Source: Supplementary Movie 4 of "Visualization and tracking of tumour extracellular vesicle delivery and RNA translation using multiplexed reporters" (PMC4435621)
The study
The authors build fluorescent and bioluminescent reporters that label the membranes of extracellular vesicles (EVs), and use them to follow EVs and their RNA in cultured cells and in living mice.

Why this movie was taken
It is part of a test of whether tumour EVs can be seen in living tissue. Mouse EL4 thymoma cells stably expressing PalmGFP (GFP with a palmitoylation signal; green, labels cell membranes and EVs) were implanted in a dorsal skinfold chamber on a C57BL/6 mouse and filmed 9 days later by multiphoton intravital microscopy. Host cells are not labelled. This is a single-panel, magnified part of Supplementary Movie 3, which shows the border between tumour parenchyma and stroma. The white circle, added by the authors, marks one large vesicle next to a tumour cell. Each frame is a maximum projection of 11 optical sections 4 µm apart (about 40 µm in total). The printed clock (min:s) runs from 00:00 to 30:00. Scale bar 5 µm.

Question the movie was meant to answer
How does the circled vesicle behave over time in relation to the nearby tumour cell?

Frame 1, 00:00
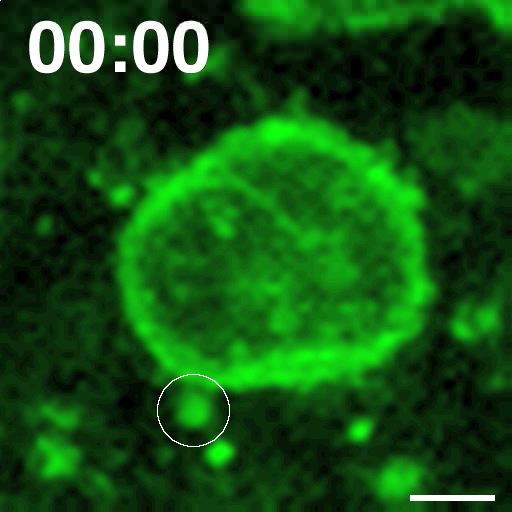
The large round cell is a living EL4 thymoma cell, about 17 µm across, at the border where tumour meets host stroma. Palmitoylation anchors PalmGFP in the inner leaflet of its membranes, so the plasma membrane stands out as a bright rim. Fainter patches inside probably combine endosomal and Golgi membranes with cell surface above and below, since the projection stacks about 40 µm of depth. The dark surroundings are not empty: unlabelled stromal cells, matrix and fluid fill them.

Tumour cells release vesicles by budding from the plasma membrane or by fusing multivesicular endosomes with it, and dying cells shed larger fragments. Any such vesicle carries PalmGFP out with its membrane. Released vesicles may drift, stick to matrix, or bind and enter cells; the movie asks which behaviour the circled one shows.

At the start, that vesicle, roughly 2 µm wide, lies just outside the cell's rim, with a narrow dimmer gap and no clear stalk. Its size far exceeds an exosome's (about 100 nm), suggesting a large microvesicle or apoptotic fragment. Other labelled bodies lie nearby, so this neighbourhood already holds shed tumour membrane. One frame cannot tell whether this cell released the vesicle, is capturing it, or merely lies near it, perhaps at another depth.

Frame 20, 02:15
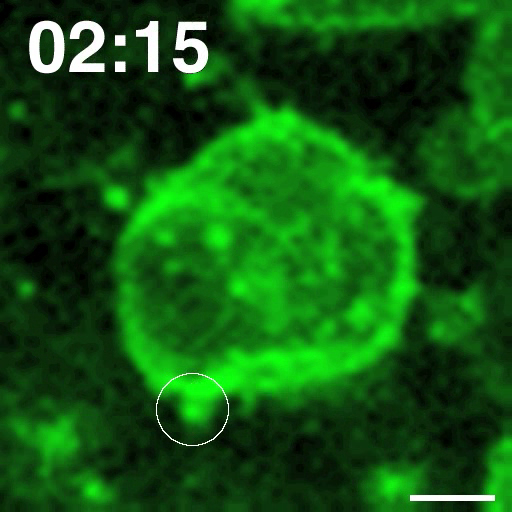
The circled vesicle has come into apparent contact with the tumour cell and stays there. The dim gap closes within the first 15 seconds, and a PalmGFP-bright bridge then joins vesicle and plasma membrane for the next two minutes. The contact begins as a taper and ends as a small knob on a broad base, so the vesicle has neither flattened into the surface nor passed inside.

A drifting vesicle could have been caught by surface receptors or lipids, or the cell's cortex could have pushed out to meet it. Alternatively, it may be a bleb whose thin neck was too faint to see at first. Both membranes carry the same label, and the projection can hide a depth gap, so neither fusion nor adhesion is proven.

Two smaller bodies nearby vanish over those same 15 seconds, probably drifting away or out of the imaged depth, which suggests that the circled vesicle is held. The cell's outline becomes more angular, consistent with an active actin cortex.

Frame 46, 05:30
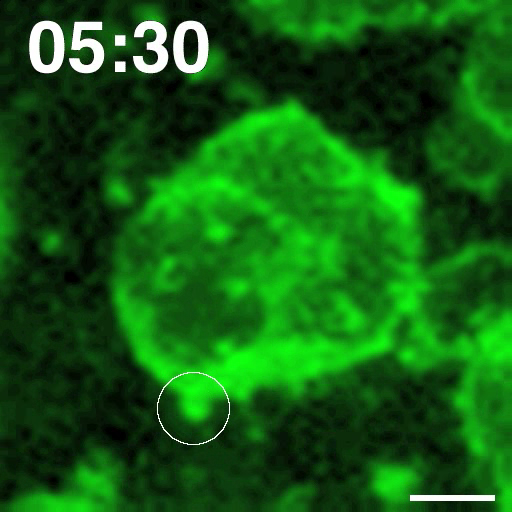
The circled vesicle stays held at the tumour cell's surface for another three minutes, neither detaching, flattening into the membrane nor moving inside. Its PalmGFP-bright base remains continuous with the rim while loose bodies farther out keep shifting or disappearing, so the link is stable. This makes a passing drift contact less likely, but a tethered vesicle and a persistent bleb would still look alike.

The larger change is on the opposite flank, where a neighbouring PalmGFP-positive cell closes in. Its patchy edge expands from about 03:30, and by 05:00 a thin membrane edge reaches the central cell. By 05:30 their signals meet at several points, while another labelled cell advances below. EL4 cells are lymphoid, so amoeboid crawling is plausible, although cells rising into the imaged depth could contribute. The central cell stays in place but becomes more angular, probably through cortical tension.

The persistent arc across its interior raises the possibility that this "cell" is two overlapping cells.

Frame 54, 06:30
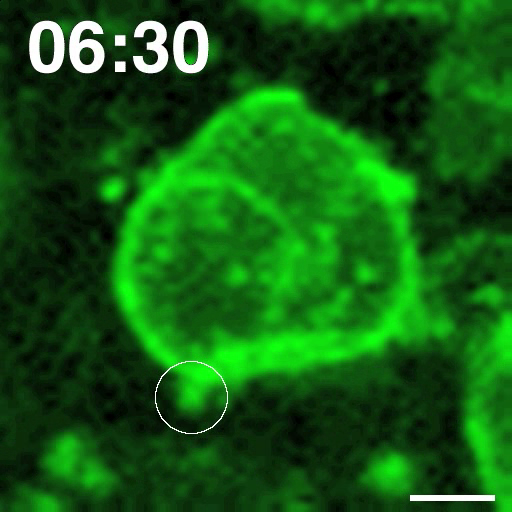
The circled vesicle remains held at the tumour cell surface for another minute, still joined to the rim by a PalmGFP-bright base. It looks slightly dimmer and more tapered, but shows no clear release or uptake.

The cell's far edge is more active: its pointed corner broadens into a flat, bright cap, and a thin spike about 1.5 µm long stands beside it from 06:00, then is lost by the end. Such brief protrusions fit actin-driven filopodia or ruffles, although a passing membrane fragment could look similar.

The internal arc has sharpened into a smooth curve running into the side rim, strengthening the idea of two closely apposed or overlapping cells. A membrane fold remains possible, and the sharper rim may partly reflect a small depth shift.

The neighbour keeps meeting the cell. Its thin edge dims and turns patchy, but a PalmGFP-bright taper still bridges the two at the lower corner, so the contact is being reshaped and has not been given up. With both membranes carrying the same label, this could be adhesion between the cells or simple overlap in depth.

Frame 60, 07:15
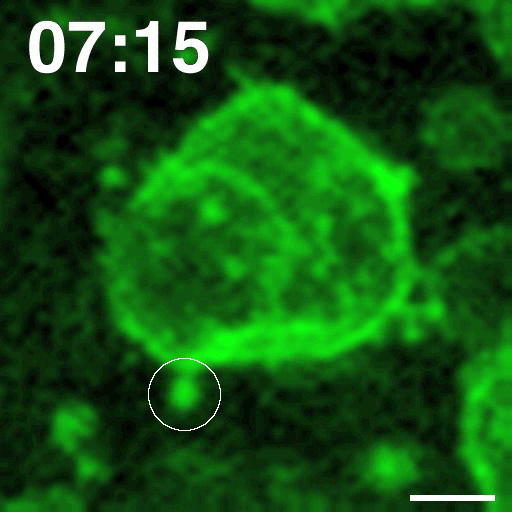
The link between the circled vesicle and the tumour cell is thinning, so the attachment described as stable is being remodelled. The broad base becomes a narrow stalk by 07:00, and by 07:15 a rounder, brighter body hangs from a dimmer neck. The vesicle barely moves while the nearby rim draws back by well under a micrometre, so retraction of the cell probably helps stretch the connection. A fluid membrane pulled this way can form a tether, but a bleb pinching at its neck or an adherent vesicle peeling away would look similar. PalmGFP still bridges the two, so release is not shown.

The flank beside the vesicle loses its crisp rim and spreads slightly outward. Its membrane has probably tilted or ruffled, or shifted in depth; lysis is unlikely because the interior keeps its pattern and the internal arc persists. A short, thin spike appears at the far apex, consistent with renewed actin protrusion, while the contact toward the neighbour breaks into small knobs and loops.

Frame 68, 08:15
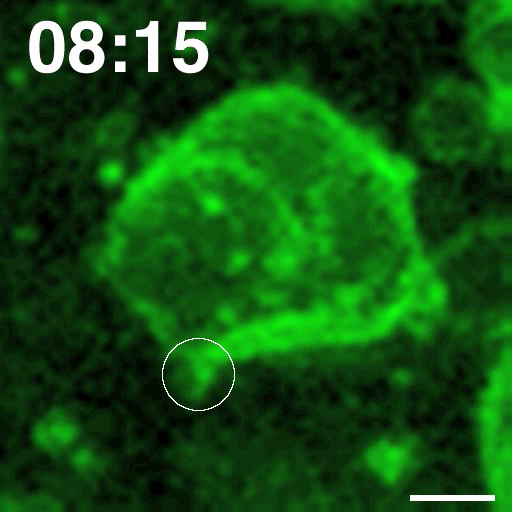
The circled vesicle has been drawn closer to the tumour cell, and its narrow stalk has given way to a short, dim wedge against the rim. The stalk persists until about 08:00, a rounded knob briefly hangs from a dim neck, and then within seconds the vesicle moves a little over a micrometre as the adjacent flank pulls inward. Nearby loose bodies do not share this movement, so the vesicle is probably physically coupled to the cell and not merely overlapping it at another depth. A retracting bleb or a tethered vesicle being reeled in would both fit. Its lower signal could mean partial merging, but tilting or a depth shift is equally possible; uptake is not shown.

The flank's rim sharpens at 07:45 and then fades again, supporting changing membrane angle or depth over lysis. The basal rim now resolves into two parallel PalmGFP lines, consistent with apposed cells or a fold. Toward the neighbour, the small knobs gather into a broad protrusion, probably actin-driven, while the apical spike has disappeared.

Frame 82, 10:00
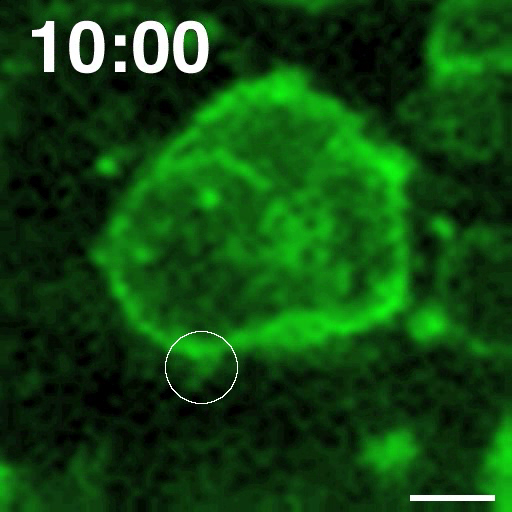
The tumour cell appears to part from the membrane protrusion on its neighbour side, leaving a rounded PalmGFP-positive body about 2 µm across. The lobed mass stays joined to the cell's corner through 09:15, compacts at 09:30, and by 09:45 a narrow dark gap separates it from the rim, while the adjacent flank straightens and draws back by roughly a micrometre. This could be a large microvesicle being shed, with cortical contraction helping to break its neck. The body sits against the faint edge of the neighbour, however, and a thin process runs outward from it by 10:00, so it may instead belong to that cell and have peeled away. That weakens the earlier reading of an actin-driven protrusion of the central cell.

The circled vesicle stays attached. It brightens into a compact knob around 09:15–09:30, then fades to a faint stub beneath a now continuous rim. Merging, flattening or a depth shift could each explain this; uptake is not shown. The internal arc persists, shortened.

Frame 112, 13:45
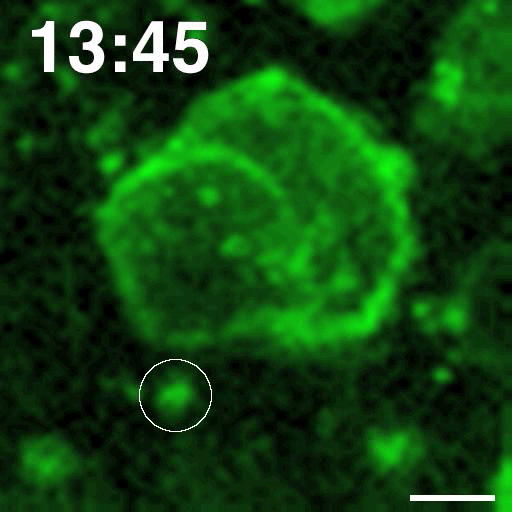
The circled vesicle comes away from the tumour cell, ending more than ten minutes of apparent contact. It is weak until about 11:00, brightens into a knob on the rim by 11:30–12:15, then fades, and around 13:00 it has lost most of its PalmGFP signal. A compact body reappears about 2.5 µm from that site by 13:30, swings roughly 1 µm farther out and then partly back by 13:45, with a dark gap of nearly 2 µm. No signal above background crosses that gap.

Its recovered brightness argues against the merging or flattening I offered for the earlier fading. The adjacent rim fades with it while the large loose body farther out keeps its brightness, so movement in depth is likely but local, a tilt of this flank and not a shift of the whole field. The near-disappearance leaves a real doubt that the body is the same one. A bleb pinching off and an adherent vesicle losing its tether both still fit, and the swing suggests a body that is loosely held.

The internal arc now forms a smooth boundary meeting a notch in the outer rim, favouring two overlapping cells; the vesicle would then have been held by the rounder one. On the neighbour side, the rounded body resolves into several smaller ones, probably shed membrane breaking up or a clump dispersing.

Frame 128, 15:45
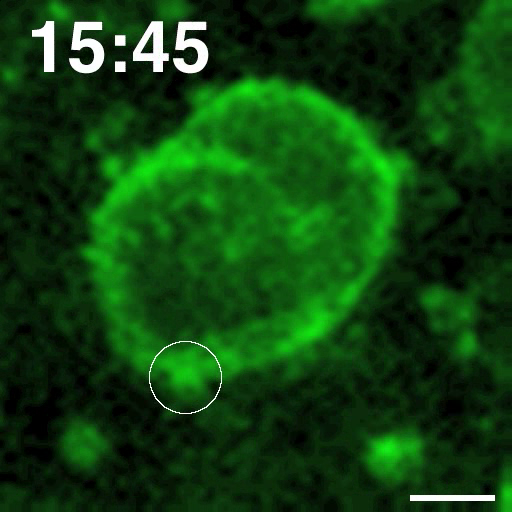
The vesicle leaves the tumour cell and then returns, so the detachment was not final. It moves about 1.5 µm farther out between 14:15 and 14:30, stays nearly still for a minute, then jumps about 2.5 µm between 15:30 and 15:45 into a PalmGFP-bright knob on the rim. The gap stays dark throughout, so no labelled neck is visible. The pause argues against free diffusion and suggests that matrix or an unseen membrane tether held it. The jump could be recoil of such a tether, local fluid movement, or recapture by surface adhesion. The large loose body does not move in that step, so drift of the whole tissue does not explain the return. The knob might also be a cell protrusion meeting or replacing the vesicle, and fusion or uptake is not shown.

The cell helps close the gap. Its lower flank dims, then re-forms as a rounded rim about 1.5 µm farther out by 14:45, and its angular corner smooths away, probably as cortical tension redistributes. The internal arc keeps changing length but persists.

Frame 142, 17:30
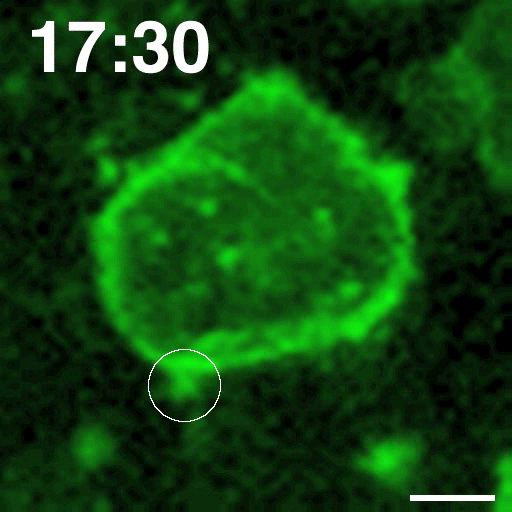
The circled vesicle stays at its recaptured site but its link to the tumour cell loosens briefly. The knob dims and broadens by 16:30, is a small PalmGFP-positive body just off the rim at 16:45–17:00, then rejoins it by 17:15 and ends as a tapered stub. This excursion is only about half a micrometre and the gap is never fully dark, so a flexible attachment is enough to explain it. A bleb extending and retracting, an adherent vesicle rocking on a tether, or tilting in depth would look similar. Uptake is not shown.

The flank facing the open stroma changes faster. It flattens and slightly dents by 16:30, with a thickened rim, then within 15 seconds bulges out, ending 1–2 µm beyond its earlier line. Local actomyosin contraction followed by pressure-driven expansion would fit, while the apex sharpens into a point.

Two internal puncta hold their positions from 16:00, and more appear by 17:30, probably endosomal or Golgi membranes. The arc's fine extension further supports overlapping cells.

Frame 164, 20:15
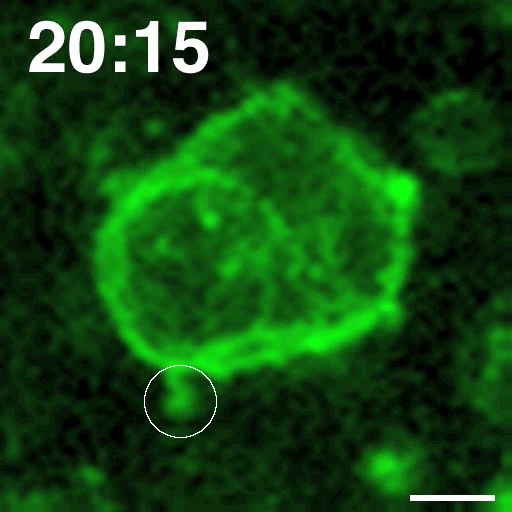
The circled vesicle is easing away from the tumour cell without escaping. It lengthens from a tapered stub, becomes a compact body just off the rim by 19:00, and lies about 1 µm from its starting place by 20:15. Most of that shift is shared with the large loose body, so the tissue is drifting and the vesicle's own outward movement is only about half a micrometre. The apparent gap around 19:45 is followed by a thin, dim PalmGFP neck, the clearest support yet for a membrane tether, which may have been too faint to see in earlier gaps. A pinching bleb and an adherent vesicle still fit; neither release nor uptake is shown.

Several small bodies beside the rounder cell's outer shoulder keep nearly the same spacing until 19:45, so they too are probably tethered or matrix-bound. Another body, bright beside the cell at 19:00, is soon gone, as expected for unbound material.

The internal arc now continues as a broken line toward the base, strengthening the two-cell reading, while three puncta keep their arrangement. The neighbour beyond the far corner shrinks to a faint rounded outline, through withdrawal or a depth shift.

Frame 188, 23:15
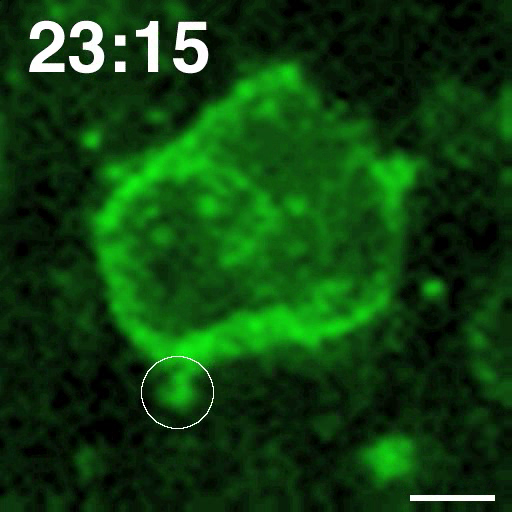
The circled vesicle stops easing outward and keeps its place for three minutes, but its PalmGFP neck comes and goes. The neck is clear at 20:30 and dim for the next minute, cannot be told from a gap around 21:45 and 22:15, and returns faintly from 22:30, strengthening again by the end. A vesicle that holds its site while the neck fades and reappears is probably attached throughout by something near the limit of detection, such as a thin membrane tether that tilts or moves in depth. A slow-pinching bleb and a captured vesicle remain possible, and neither escape, merging nor entry is shown. The vesicle shifts about half a micrometre along with the adjacent rim. The large loose body farther out shifts similarly, so this is probably tissue motion and not a pull on the tether.

The tumour cell keeps reshaping around this fixed site. Its apex extends a little beyond the shared shift and its angular lower far corner rounds off, consistent with cortical actin remodelling. By 23:15 the far-side rim has dimmed, probably because the membrane tilted or moved in depth, since the cell keeps its internal pattern. The internal arc now curves farther around the rounder body, again favouring two overlapping cells, and two puncta within it persist. Small bodies along that cell's outer flank rearrange and thin out, so they are held less firmly than the earlier constant spacing suggested.

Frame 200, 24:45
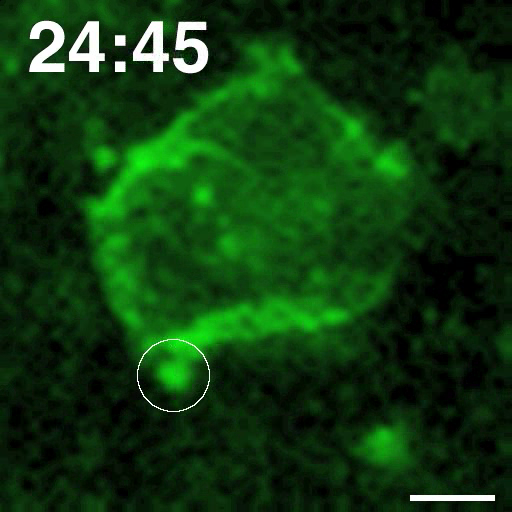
The circled vesicle stays held beside the tumour cell for another 90 seconds, its connection changing shape without settling into release or uptake. It is a column on the rim at 23:30, a hooked taper at 24:00 and a compact PalmGFP-bright body on a short, dim neck by 24:45. It ends up to 1 µm from its starting place, but nearly all of that shift is shared with the large loose body, so it does not reflect pulling by the cell.

Two small bodies lie beside the rounder cell's outer shoulder. The nearer one sits close against the rim at the start, then stays about a micrometre off it, so it too is probably tethered or matrix-bound. The outer one fades by 24:45, through loss or a change in depth.

In the last 15 seconds the rounder cell's outer rim thins into patches, a short spike appears and the far-side rim fades. Ruffling or a small depth shift could explain this. The internal arc now forks cleanly from the outer rim in a Y, as expected where two cells' membranes meet, and one internal punctum persists.

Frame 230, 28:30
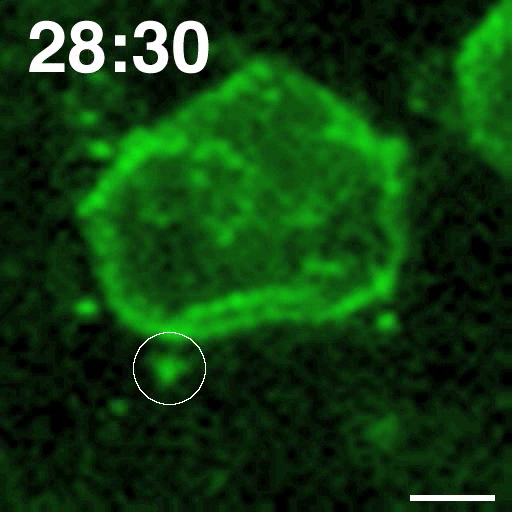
The circled vesicle stays beside the tumour cell for almost four more minutes, and its link becomes harder to see. A broad PalmGFP neck is present until 25:30, disappears by 26:00, returns faintly around 26:15–26:30 and again near 28:15, and otherwise leaves a gap of about 1 µm. After losing some brightness in the first half minute, the vesicle keeps roughly the same signal. The large loose body halves in brightness after 26:45 without a matching change in the vesicle, so that body has probably turned or moved in depth by itself. A very thin tether or matrix attachment could still hold the vesicle; neither final release nor uptake is shown.

Unbound material behaves differently. Two bright bodies lie beside the rounder cell around 25:15, a similar pair and a fainter body lie on the other side of the vesicle at 25:30, and all are gone by 26:00. If it is one pair, it travelled about 10 µm in 15 seconds, which suggests flow of interstitial fluid more than diffusion. It passes the held vesicle without carrying it along.

The tumour cell recovers its far-side rim by 26:00, supporting membrane tilt or depth change over membrane loss. Two parallel basal membranes reappear, while the internal arc breaks into patches. A labelled neighbour advances about 3 µm, at a speed compatible with slow amoeboid crawling, without making contact.

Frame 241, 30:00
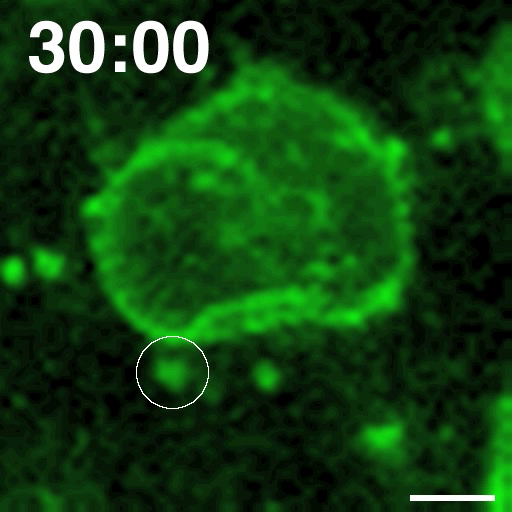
The circled vesicle ends the movie still beside the tumour cell, separated by a dark gap of about 1 µm. It tapers toward the rim around 28:30–28:45, then rounds up with no clear neck, keeping nearly the same PalmGFP signal. The large loose body brightens back to its earlier level in place, so its dimming was a reversible change, probably in depth, and the vesicle took no part in it. An unseen tether or matrix attachment could still hold the vesicle. Over 30 minutes it repeatedly joined and left the rim near one site, without clear uptake.

Free bodies turn over much faster: several appear and vanish within 15–30 seconds, and two lie beside the rounder cell at the end, consistent with drift through interstitial fluid. The internal arc reforms and the basal membranes separate clearly, supporting two overlapping cells. The neighbour's edge withdraws about 1 µm after 29:30 and fades, so part of its earlier advance may have been movement through depth.

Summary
PalmGFP marks the inner leaflet of tumour cell membranes, so EL4 cells and the membrane they shed are seen against an unlabelled stroma. At 00:00, a circled vesicle about 2 µm wide, too large for a single exosome although a cluster of smaller vesicles could look alike, lies just off a tumour cell. It contacts the rim within 15 seconds and is drawn to a stalk by 07:00–07:15. It is pulled closer by 08:15, nearly fades from view around 13:00, and reappears separated by about 2 µm at 13:30–13:45. It rejoins by 15:45, loosens slightly and settles back by 17:15. From about 19:00 it sits just off the rim on a neck that comes and goes, and ends about 1 µm away at 30:00. Meanwhile, the cell changes from round to angular, with short-lived spikes and bulges that fit actin remodelling and shifting cortical tension. An internal arc and doubled basal membrane suggest two overlapping cells. Smaller labelled bodies come and go within seconds, probably carried in interstitial fluid. The vesicle's net displacement of about 2.5 µm is almost the same as that of a distant labelled body, so it is probably tissue drift.

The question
The movie answers partly. It clearly shows a vesicle near one site for most of 30 minutes, in apparent contact (02:15, 07:15, 15:45, 17:30), clearly apart only from 13:30 to 15:30, and otherwise close to the rim with an intermittent link. It shows no convincing uptake, fusion or lasting escape. The neck visible at 07:15, 20:30 and 23:30 and the return at 15:45 favour a tether, but no neck is seen during the widest separation, when matrix could have held the vesicle instead. It does not show whether the vesicle is a bleb pinching from this cell or a captured vesicle, because both membranes carry PalmGFP. Depth is lost in the 40 µm projection, so contact itself is not proven. The near-disappearance around 13:00 and the single-step jump before 15:45 leave real doubt that one body is followed throughout.

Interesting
1. The vesicle keeps returning to one site, with an intermittent neck. An elastic membrane tether could delay its release (low to moderate confidence, since the neck is near the limit of detection). Bleaching the vesicle would test this: recovery through the neck would indicate continuous membrane. Mixing tumour cells carrying different membrane colours would help reveal its source.

2. The large body I called loose drifts slowly with the tissue, while the circled vesicle strays up to about 2.5 µm from its starting position relative to it and ends within about half a micrometre of that position. Smaller bodies pass in seconds; one pair at 25:15–25:30 may have covered about 10 µm in 15 seconds. Matrix may retain large vesicles, which weakens the case that the cell alone holds the circled one. I am fairly sure of the differing persistence, but not of the cause. Collagen second-harmonic imaging, with tracking in three dimensions, could test it.

3. The arc, clearest at 13:45, and the doubled basal membrane at 30:00 suggest two overlapping cells (moderate confidence). The combined outline is no larger than the biggest single cells in the wider view of a tumour border, so a fold or one cell inside another stays possible. Finer optical sections with a nuclear label would separate these.

4. In the study's companion movie of a tumour border with soluble GFP, small bright bodies outside cells are more than ten times rarer than with PalmGFP. Fragments full of cytosol should have shown there, so most bodies here are probably rich in membrane and poor in cytosol. That makes cytosol-filled apoptotic fragments or blebs less likely in general, but says nothing direct about the circled vesicle, and the two movies may differ in sensitivity. Labelling membrane and cytosol together in one tumour would test it.

